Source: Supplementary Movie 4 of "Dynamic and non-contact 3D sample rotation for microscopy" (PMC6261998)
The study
The authors put magnetic material into or next to fixed or living specimens (zebrafish, artemia, mouse embryos) and apply external magnetic fields, to test whether sample orientation can be controlled without contact on a microscope.

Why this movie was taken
It tests a microscope-stage insert holding two electromagnets. A live, anaesthetised (Tricaine) 5 days post fertilization zebrafish larva, treated with PTU to block pigment, lies in fluid (E3) inside a glass capillary, which runs vertically through the frame. Superparamagnetic beads were injected into the yolk at the embryo stage. The tapered dark shapes at left and right are the sharpened cores of the electromagnets, which can be powered separately; when each is on is not marked in the frames. Single bright-field view on an upright epifluorescence microscope; the matching figure uses Tg(kdrl:GFP) larvae, but no fluorescence is shown here. The printed clock runs from 0.0 to 19.6 s, about 0.07 s per frame. No scale bar in the frames.

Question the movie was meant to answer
Does the larva's position or orientation in the capillary change when the electromagnets are operated, and if so how, and how fast?

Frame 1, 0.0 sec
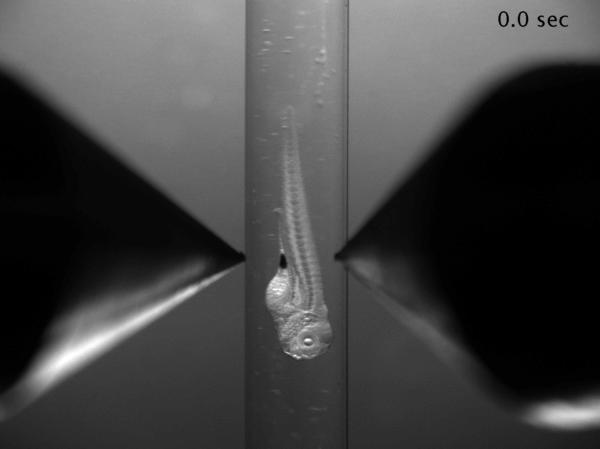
The larva is an anaesthetised, unrestrained body with a magnetic handle in its belly, free to turn in the E3 or on the glass. At 5 days it still carries a remnant of yolk beneath the gut, and beads injected there at the embryo stage have stayed as one compact, dark clump at the rear of the yolk mass. PTU has left even the eye transparent, so this clump is almost certainly beads rather than melanin. Superparamagnetic beads have almost no magnetisation without a field, but in one they magnetise and are pulled up the gradient toward the nearer or stronger pole tip. Because the clump lies ventral to the body axis, a sideways pull should both shift the larva and roll it about its long axis, resisted mainly by the drag of the E3 and contact with the glass. Tricaine blocks voltage-gated sodium channels, mainly the neural ones (PMC4121177), and so silences swimming, which makes any turn more likely to be passive.

The larva now hangs head down in side view, with one eye and its lens, the ear region and the segmented trunk muscles in profile. Its belly faces the left core and the beads sit level with both tips, nearer the left one. That fits a pull from the left magnet, but a single frame cannot distinguish this from simple rest.

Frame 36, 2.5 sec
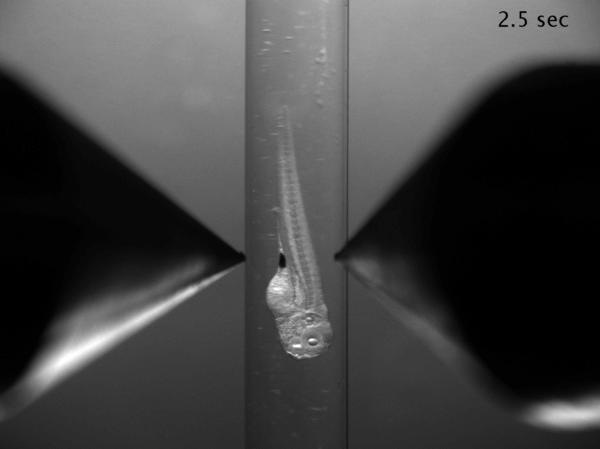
The larva has begun to roll slowly about its head-to-tail axis, without travelling along the capillary. For about the first 1.6 s it barely changes. By 2.0 s the second eye starts to show, and by 2.5 s its bright lens stands apart on the throat side of the first. The two eyes, superimposed in profile, have separated as the head turns oblique. The first lens shifts slightly toward the back and the yolk looks broader, so the belly is probably rotating toward the viewer, though a transparent head makes near and far hard to tell apart.

The trunk stays straight, with no tail beat, which argues for passive turning rather than swimming. The bead clump hardly moves and remains nearer the left core, while the tail tip drifts slightly that way. A change in magnetic pull on this ventral handle could supply the torque, perhaps as the right magnet begins to compete or the left releases. Settling or fluid drift is not yet excluded.

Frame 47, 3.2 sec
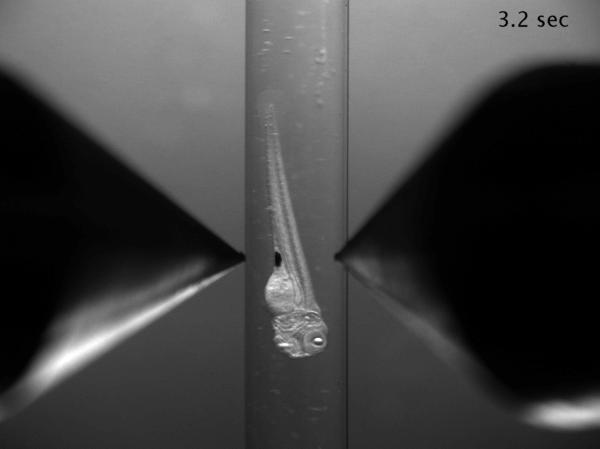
The larva's roll speeds up, with its belly most likely turning toward the viewer. Its head opens only gradually until about 3.1 s, then turns clearly further in the next tenth of a second or so. The eyes now sit on opposite sides of the head, and folded throat tissue, probably jaw and gill arches, appears behind them. The sharper eye has moved to the back side and the yolk overlaps the trunk more, both of which fit an oblique ventral view. The segmented muscle blocks lose their side-on pattern.

The body axis swings toward the left core, most at the tail, while the beads shift only slightly that way. Part of their approach to the trunk is therefore the trunk moving in behind them. That weakens the idea that the right magnet is pulling the beads across, and suggests a largely held handle with the body pivoting around it. The straight trunk still argues against swimming. If the upright microscope looks down on it, dense beads would be turning upward, so their settling is a poor explanation.

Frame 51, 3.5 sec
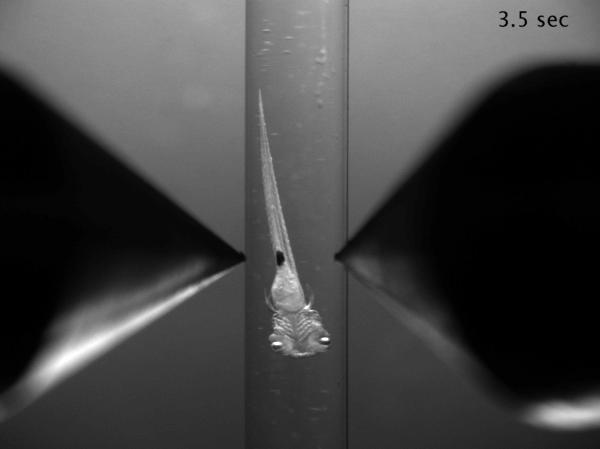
The larva completes most of a quarter-turn about its long axis and now lies almost belly-on to the viewer. The turn is quick: in about 0.3 s the head goes from oblique to nearly symmetrical, with an eye on each flank and the gill arches forming paired chevrons around the midline. Both pectoral fins emerge beside the yolk, and the tail narrows to a fine taper as its flat median fin turns edge-on. The yolk and beads lie over the trunk instead of beside it, which strengthens the ventral-view reading.

Because tail, trunk and head turn together, without a tail beat, the larva is probably being rolled passively as a nearly rigid body. The yolk moves toward the right core and the bead clump follows slightly, reversing its earlier leftward drift. That revives the possibility, discounted at 3.2 s, that a rightward pull contributes, though the beads' small displacement means torque from a largely held handle is still possible. The tail's continued lean toward the left core shows some pivoting as well as roll.

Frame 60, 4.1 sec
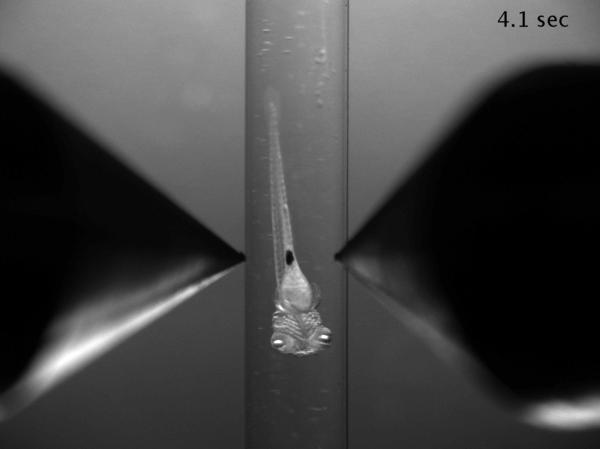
The larva rolls past belly-on, and its belly now begins to face the right core. The bead clump moves rightward throughout, from the left side of the trunk to its right edge and midway between the tips, while the trunk beside it shifts only about half as far. The yolk follows and bulges beyond the right flank, and the gill-arch midline slips off-centre. The beads move fastest at about 3.7 s, slow to roughly a third of that speed by 4.0 s, and are speeding up again at 4.1 s.

With the beads leading and the body turning around them, a net rightward pull on this ventral handle, probably from the right magnet, is now the better explanation, and the largely held handle suggested at 3.2 s looks less likely. The slowing could reflect a shorter lever arm as the beads swing toward that side, or drag and glass contact; the renewed speed suggests the pull itself has not faded.

The tail swings back toward the capillary axis without beating, consistent with passive motion. Its tip blurs and the tail looks shorter, so it has probably tilted out of focus, although the transparent fin turning obliquely could contribute.

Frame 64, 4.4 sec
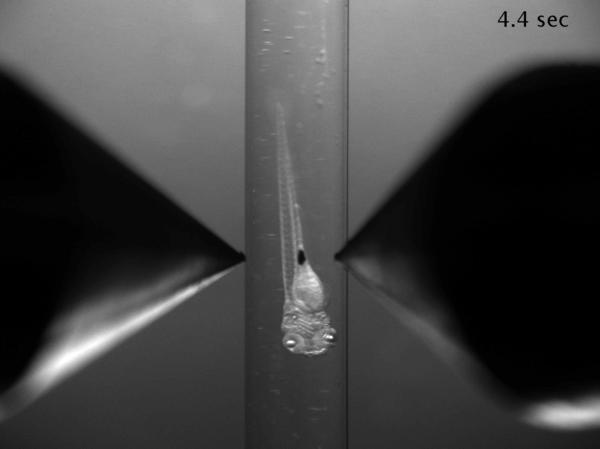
The larva is now being pulled bodily toward the right core as well as rolled. The bead clump crosses the midpoint between the tips and ends nearer the right one, and this time the trunk and head travel with it. The movement accelerates, with bead steps growing roughly threefold over 0.3 s. In a body slowed mainly by drag, speed follows force, so this fits a magnetic pull that steepens as the beads approach a pole, though rising magnet current could do the same. The clump stays level with the tips, as expected if they set the direction.

The roll continues too: the eyes draw closer together, the gill-arch midline shifts toward the right flank, and muscle segmentation becomes clearer as the trunk turns side-on. The tail follows more slowly and without beating, so it is probably dragged along passively from the beads' anchorage. This strengthens the rightward-pull explanation and makes the held-handle idea untenable for this phase.

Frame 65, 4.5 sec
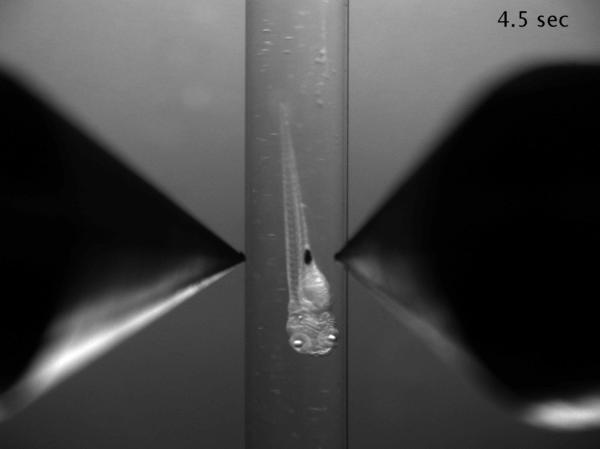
The larva is still being carried sideways toward the right core, with the bead clump as the towing point. In a single frame interval, about 0.07 s, the clump covers roughly a fourteenth of the gap between the tips, its fastest step so far, and stays level with them. The neighbouring trunk shifts about three-quarters as far. The beads therefore appear firmly lodged in the yolk tissue, passing their force to the whole body instead of tearing free.

The tail lags further behind, as expected if drag holds back a passive tail far from the pull. The trunk stays straight, with no beat.

Roll also continues: the trailing eye keeps pace with the beads while the leading eye advances only about two-fifths as far, so the two converge as the head turns toward profile. Rotation alone can explain this, but the leading eye is also near the capillary wall, so glass contact may be starting to restrain the head.

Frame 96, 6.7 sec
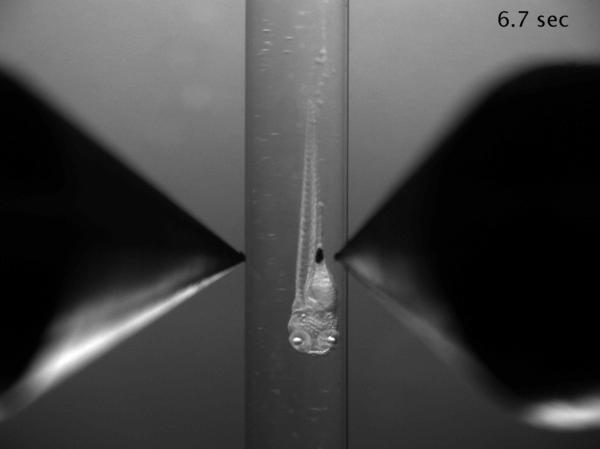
The larva reaches the right side of the capillary, rests there, and then pivots. Its advance stops within about 0.15 s: the leading eye is held first, the trailing eye closes in, and by about 4.7 s the beads and head are almost still. So sudden a stop close to a pole supports the suspected glass contact, with the head probably braced against the inner wall. For about the next second the beads do not measurably move. Then, at about 5.9 s, they abruptly start creeping toward the right tip at a slow, even pace and the tail begins to follow, so a magnetic pull behind a braced head would act as a lever. The sudden restart suggests a rise in current or a lost grip on the glass.

The tail swings fastest from about 6.2 s, and by 6.7 s the body's lean has reversed, placing the tail to the right of the trunk. The trunk remains straight, again suggesting passive motion.

The roll also partly reverses from the same moment: the trailing eye moves back out, the gill arches become more symmetrical, and the beads lie nearer the trunk. The broad head and belly may be resettling against the curved glass while the beads are drawn rightward. The clump stays lodged behind the yolk.

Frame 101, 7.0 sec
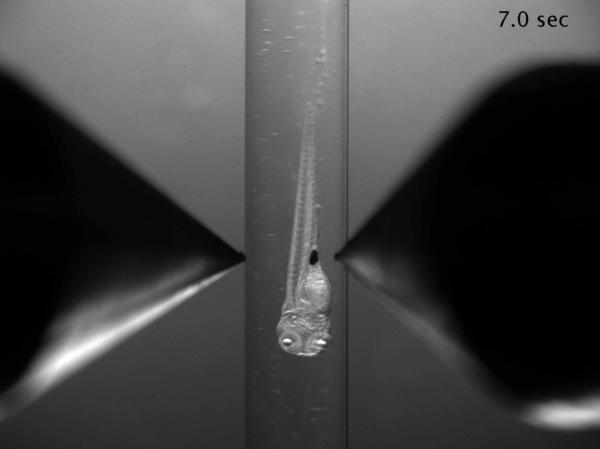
The larva is coming away from the right side of the capillary, head first. Over about 0.3 s both eyes shift leftward by nearly the same distance, and the bead clump retreats from the right core by roughly two-thirds as much. The tail tip barely moves, so the straight body pivots about its tail end and leans further, again without a beat.

Inertia fades almost at once in a body this small, so a rebound is unlikely. The right pull has probably weakened, with either the left magnet or settling on the curved glass now supplying the motion. A leftward force at the beads could still move the head furthest if the tail is held by drag or contact. This makes a change in magnet current the likelier cause of the partial unrolling at 6.7 s, rather than resettling under continued rightward pull.

The roll changes little: the beads sit slightly farther from the trunk and the belly still faces obliquely right, so the larva has moved sideways before turning over.

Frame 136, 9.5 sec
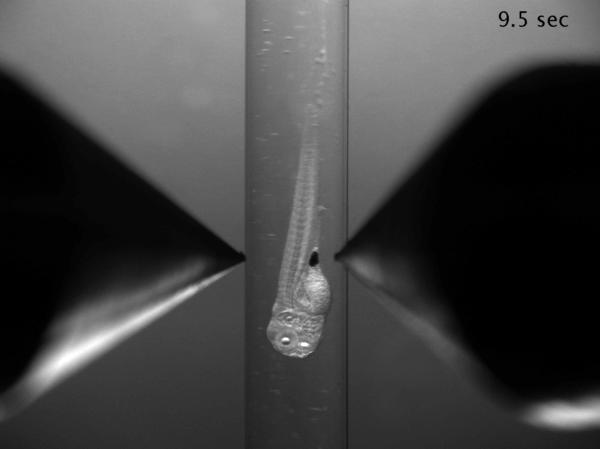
The larva settles into a new orientation with its belly and beads facing more squarely toward the right core, the reverse of its starting pose. It gets there in two steps. The leftward shift ends suddenly: at about 7.3 s the beads nearly stop within a frame and the tail reverses, while the head goes on rolling. The clump then creeps back rightward to where it was at 7.0 s, and the body keeps rolling, mostly before 8.6 s and only slightly after. The lenses close to a little over half their earlier separation, the ear region clears, and the trunk broadens into side-on muscle blocks, set further from the beads.

The sudden stop could be a returning right pull or the body meeting the glass. The slow turn afterwards looks like relaxation to a balance. A rightward pull may hold the ventral handle while the body turns until the beads lie on the magnet's side. Gravity could do much the same with the magnet off, because anaesthetised larvae with an under-inflated swim bladder sink in E3 (PMC10281257), and this larva shows no obvious gas-filled one, so it may simply be coming to lie on its side. The tail blurs, probably tilting out of focus, and never beats.

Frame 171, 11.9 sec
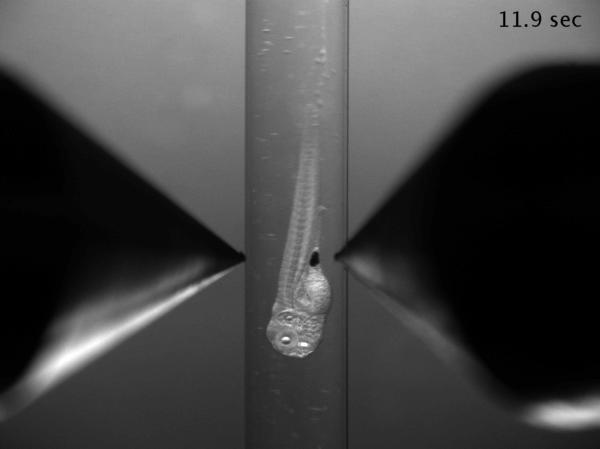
The larva holds the pose it reached by about 8.6 s. For these 2.4 s its eyes, trunk and bead clump keep their places to within about the frame-to-frame jitter, with at most a trace of further roll toward profile. The turning has therefore practically run its course, and the forces on the body now balance.

The balance falls short of full profile, since the second lens still shows beside the first. Contact of the yolk or head with the curved glass probably stops the last part of the roll, although a pull directed slightly out of the viewing plane would do the same. Stillness cannot show whether the right magnet is on: the beads lose their pull without a field, but friction could keep the larva where it lies.

The lack of drift or settling makes steady fluid flow a poor explanation for the earlier turn. The trunk and tail show no twitch, consistent with Tricaine still suppressing swimming.

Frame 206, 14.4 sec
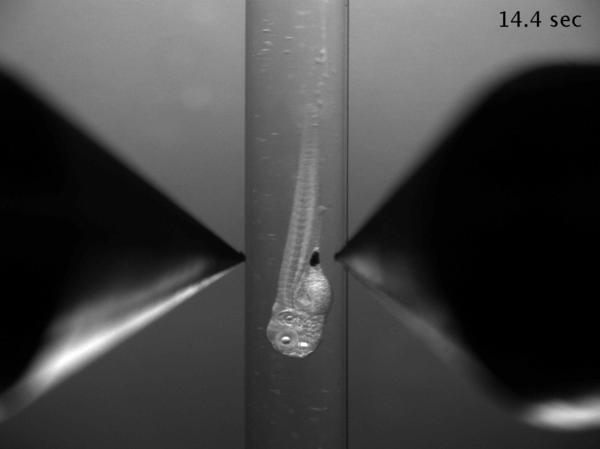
The larva does not visibly change. Its lenses, ear, trunk and bead clump keep their places to within jitter for another 2.5 s, so it has now held this belly-right pose for nearly 6 s, several times longer than the fast part of the turn took. The larva is therefore at a stable balance, not creeping slowly toward full profile; even the trace of roll suspected at 11.9 s does not continue.

The bead clump stays level with the tips and seated at the rear of the yolk. If the right magnet is still on, the yolk tissue is bearing the pull without letting the beads migrate; if it is off, friction against the glass is probably enough to keep the larva from rolling back. The movie cannot yet separate these, and a response to the left magnet would be the clearer test. The trunk again shows no twitch, as expected under Tricaine.

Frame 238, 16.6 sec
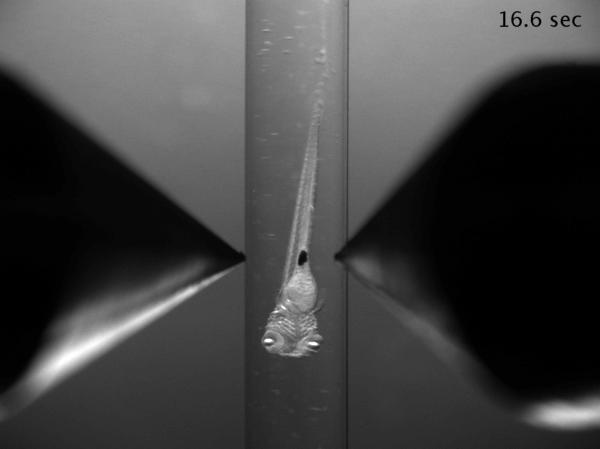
The larva leaves its resting pose and rolls back the way it came, its belly swinging from the right core toward the viewer. The departure begins abruptly at about 14.7 s: within one frame, after nearly 6 s at rest, the beads, yolk and head start leftward together while the tail stays behind. They almost stop again by about 15.5 s with little roll, then accelerate from about 16.0 s. Most of the turn comes between 16.2 and 16.6 s, when the eyes part onto opposite flanks, the gill-arch chevrons and a pectoral fin emerge, and the tail narrows as its fin turns edge-on.

The bead clump moves left by roughly a seventh of the gap between the tips in all and comes to lie over a trunk that hardly shifts sideways, so the handle leads the roll again. So sudden a start from rest is what a switched current would give, and slow drift explains it poorly. The left magnet is probably now pulling, with the right off or weak, because the clump is still nearer the right tip. Simple release would not obviously lift dense beads toward the viewer, if the microscope looks down. The near-stop before the roll suggests grip on the glass or a second change in current. The trunk shows no beat.

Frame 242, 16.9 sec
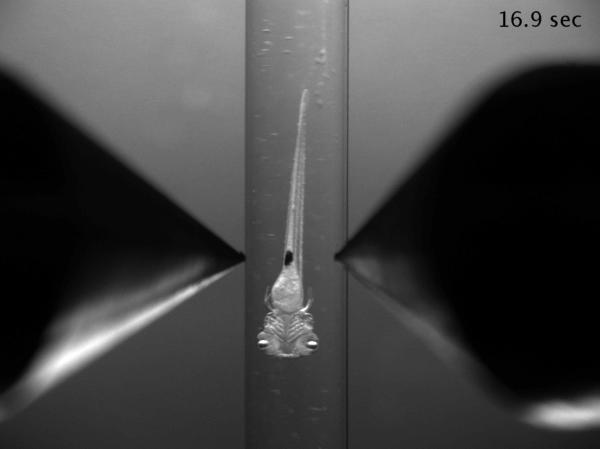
The larva rolls through belly-on and keeps going, so its belly now begins to face the left core, reversing the turn seen around 3.5–4.1 s. The bead clump moves left by about a sixth of the gap between the tips, crosses from the right side of the trunk to its left edge, and ends just past the midpoint. The trunk beside it shifts about half as far, so the ventral handle still leads.

After a smaller first step, the beads move at nearly constant speed through the midpoint, where equal magnets would balance. That strengthens the case for a dominant left magnet, since simple release from the right would give little reason to continue past belly-on.

The head turns almost in place, its eyes and gill arches nearly symmetrical and both pectoral fins spread. The tail swings left toward the capillary axis without beating and its tip sharpens, probably because it has levelled back into focus. This fits passive dragging behind the beads.

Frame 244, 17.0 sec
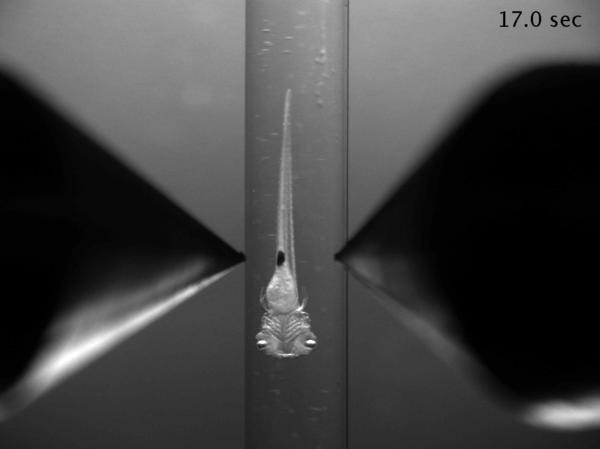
The larva now swings round its head instead of mainly rolling, and its body comes almost into line with the capillary. In about 0.13 s the bead clump moves a further twelfth or so of the gap toward the left core, the tail tip more than twice as far, and the eyes hardly at all. Displacement grows toward the tail and the trunk stays straight, as expected of a nearly rigid, passive body pivoting at the head. A leftward pull on beads lodged behind the head would do this if drag or glass contact holds the broad head; which one dominates is unclear.

The trunk beside the beads now shifts at least as far as they do, so the handle no longer leads the body. Roll has slowed but may continue slightly, with the gill-arch midline and yolk shifting left between nearly stationary eyes. The beads keep a steady speed past the midpoint, further supporting left-magnet pull.

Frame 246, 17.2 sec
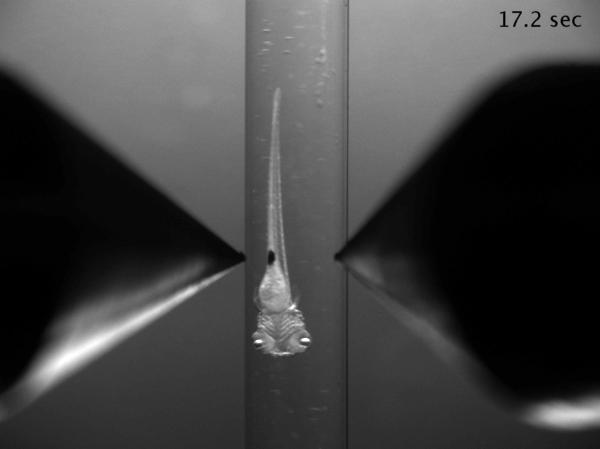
The larva shifts from pivoting about its head to being carried bodily toward the left core. In about 0.13 s the bead clump covers another tenth of the gap between the tips, ending less than a third of the gap from the left one. The tail tip moves only slightly further than the beads and slows in the second half, while the head, almost still at first, picks up speed. The straight body now leans just past the capillary axis, tail leftward, without a beat.

The released head makes firm glass contact an unlikely cause of the 17.0 s pivot; drag on the broad head, or a brief snag, is more probable. The beads keep or slightly gain speed, as expected of an active left magnet.

Roll toward the left core also continues: the trailing eye advances further than the leading one, narrowing their separation, as in the rightward pull at 4.5 s. The leading eye is near the wall, so contact may be starting to slow the head again.

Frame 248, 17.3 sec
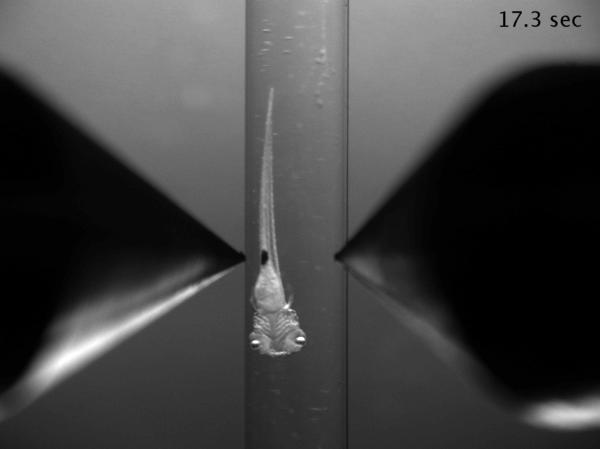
The larva's leftward tow starts to meet resistance at the head. The bead clump, still level with the tips, covers about a thirteenth of the gap in 0.13 s and ends roughly a fifth of the gap from the left core, but most of that comes in the first half. Both eyes advance early and then nearly stop, while the tail continues left at a more even pace.

An attractive pull should steepen this close to a pole, so the slowing suggests added resistance, probably from the leading side of the head meeting the inner glass. This mirrors the braking near the right wall before 4.8 s and supports the contact suspected at 17.2 s, though a change in current remains possible.

Roll is now minor: the trunk keeps pace with the beads and the eyes converge only slightly. The mid-body bows faintly leftward between head and tail tip, as passive flexing under a mid-body pull might produce, so "nearly rigid" is only approximate. No tail beat appears.

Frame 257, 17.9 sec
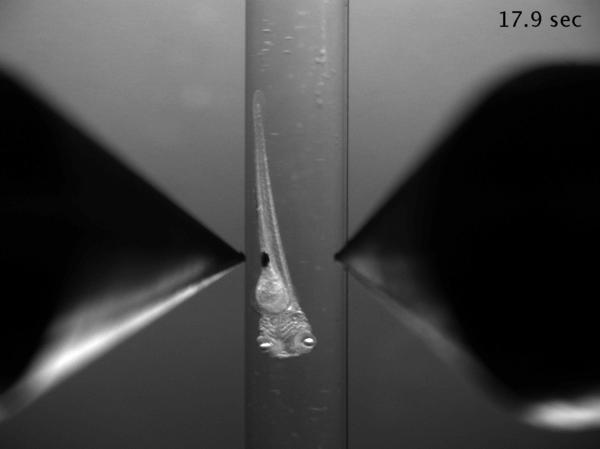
The larva stops being towed and pivots about its held bead clump while resuming the roll toward the left core. The clump edges left until about 17.5 s, then returns roughly to its starting place, so magnetic pull and resistance from glass contact now nearly balance. Around it the tail keeps swinging left, slowing after about 17.6 s, while the head reverses and moves right, fastest in the last tenth of a second or so. The trailing tail is probably catching up, with the broad head or yolk rolling off the curved wall. Torque aligning the elongated clump with the field could add to this.

The roll shows late: the trunk moves out from behind the beads, the gill-arch midline slips left, and the trailing pectoral fin disappears from beside the yolk. No tail beat appears.

This resembles the right-wall sequence at 5.9–7.0 s, so the head-first departure then may have needed no change in current, contrary to my preference at 7.0 s. The beads retreated further there and stopped abruptly at 7.3 s, however, so a change in current remains possible.

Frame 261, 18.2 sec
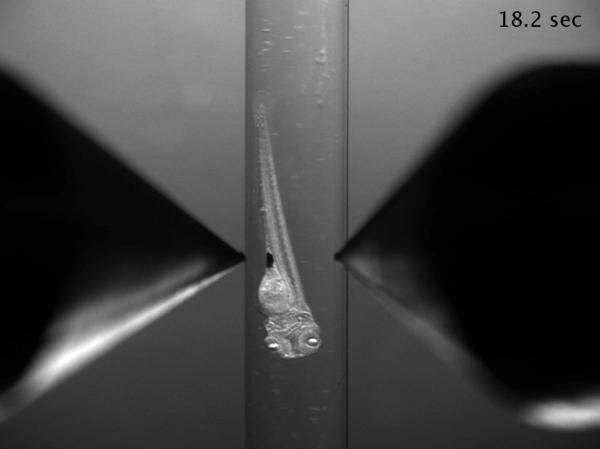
The larva now backs away from the left side of the capillary while still rolling its belly toward the left core. The bead clump retreats by about a twentieth of the gap between the tips in roughly 0.3 s, fastest at about 18.0 s and then slowing, so it is no longer the fixed pivot described at 17.9 s. The trunk moves further right than the beads and stands out more clearly beside them. The eye nearer the left core moves about twice as far as the other, narrowing their separation as the head turns toward profile, and the ear region clears.

The left magnet may still supply torque while the deep yolk and head push the body off the curved glass as they turn, but a drop in current, with the larva settling back onto its side, would also give roll and retreat together. The retreat resembles the one at 7.0 s in direction, though that one stopped within a frame at 7.3 s while this one is slowing gradually.

The tail shifts slightly right and blurs at its tip, probably tilting out of focus, without a beat.

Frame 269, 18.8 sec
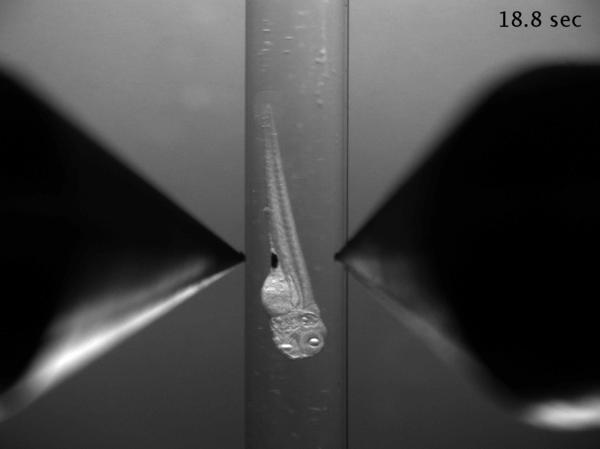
The larva is settling back toward its starting pose, rolling its belly toward the left core while easing off the glass. The two lenses close to about two-thirds of their separation at 18.2 s, nearly all through the eye nearer the left core moving inward. The ear region opens beside the gill arches, and the trunk broadens into side-on muscle blocks, set further from the beads. Both roll and retreat are slowing: the bead clump backs off by about another twentieth of the gap between the tips, but takes twice as long.

The left magnet is probably still turning the ventral handle toward itself, with the yolk and head pushing against the wall as they roll. Unlike on the right side after 7.4 s, the beads have not yet crept back toward their pole, so weaker current remains possible.

The tail drifts right with the rest of the body, its tip fainter and probably tilted out of focus, and shows no beat.

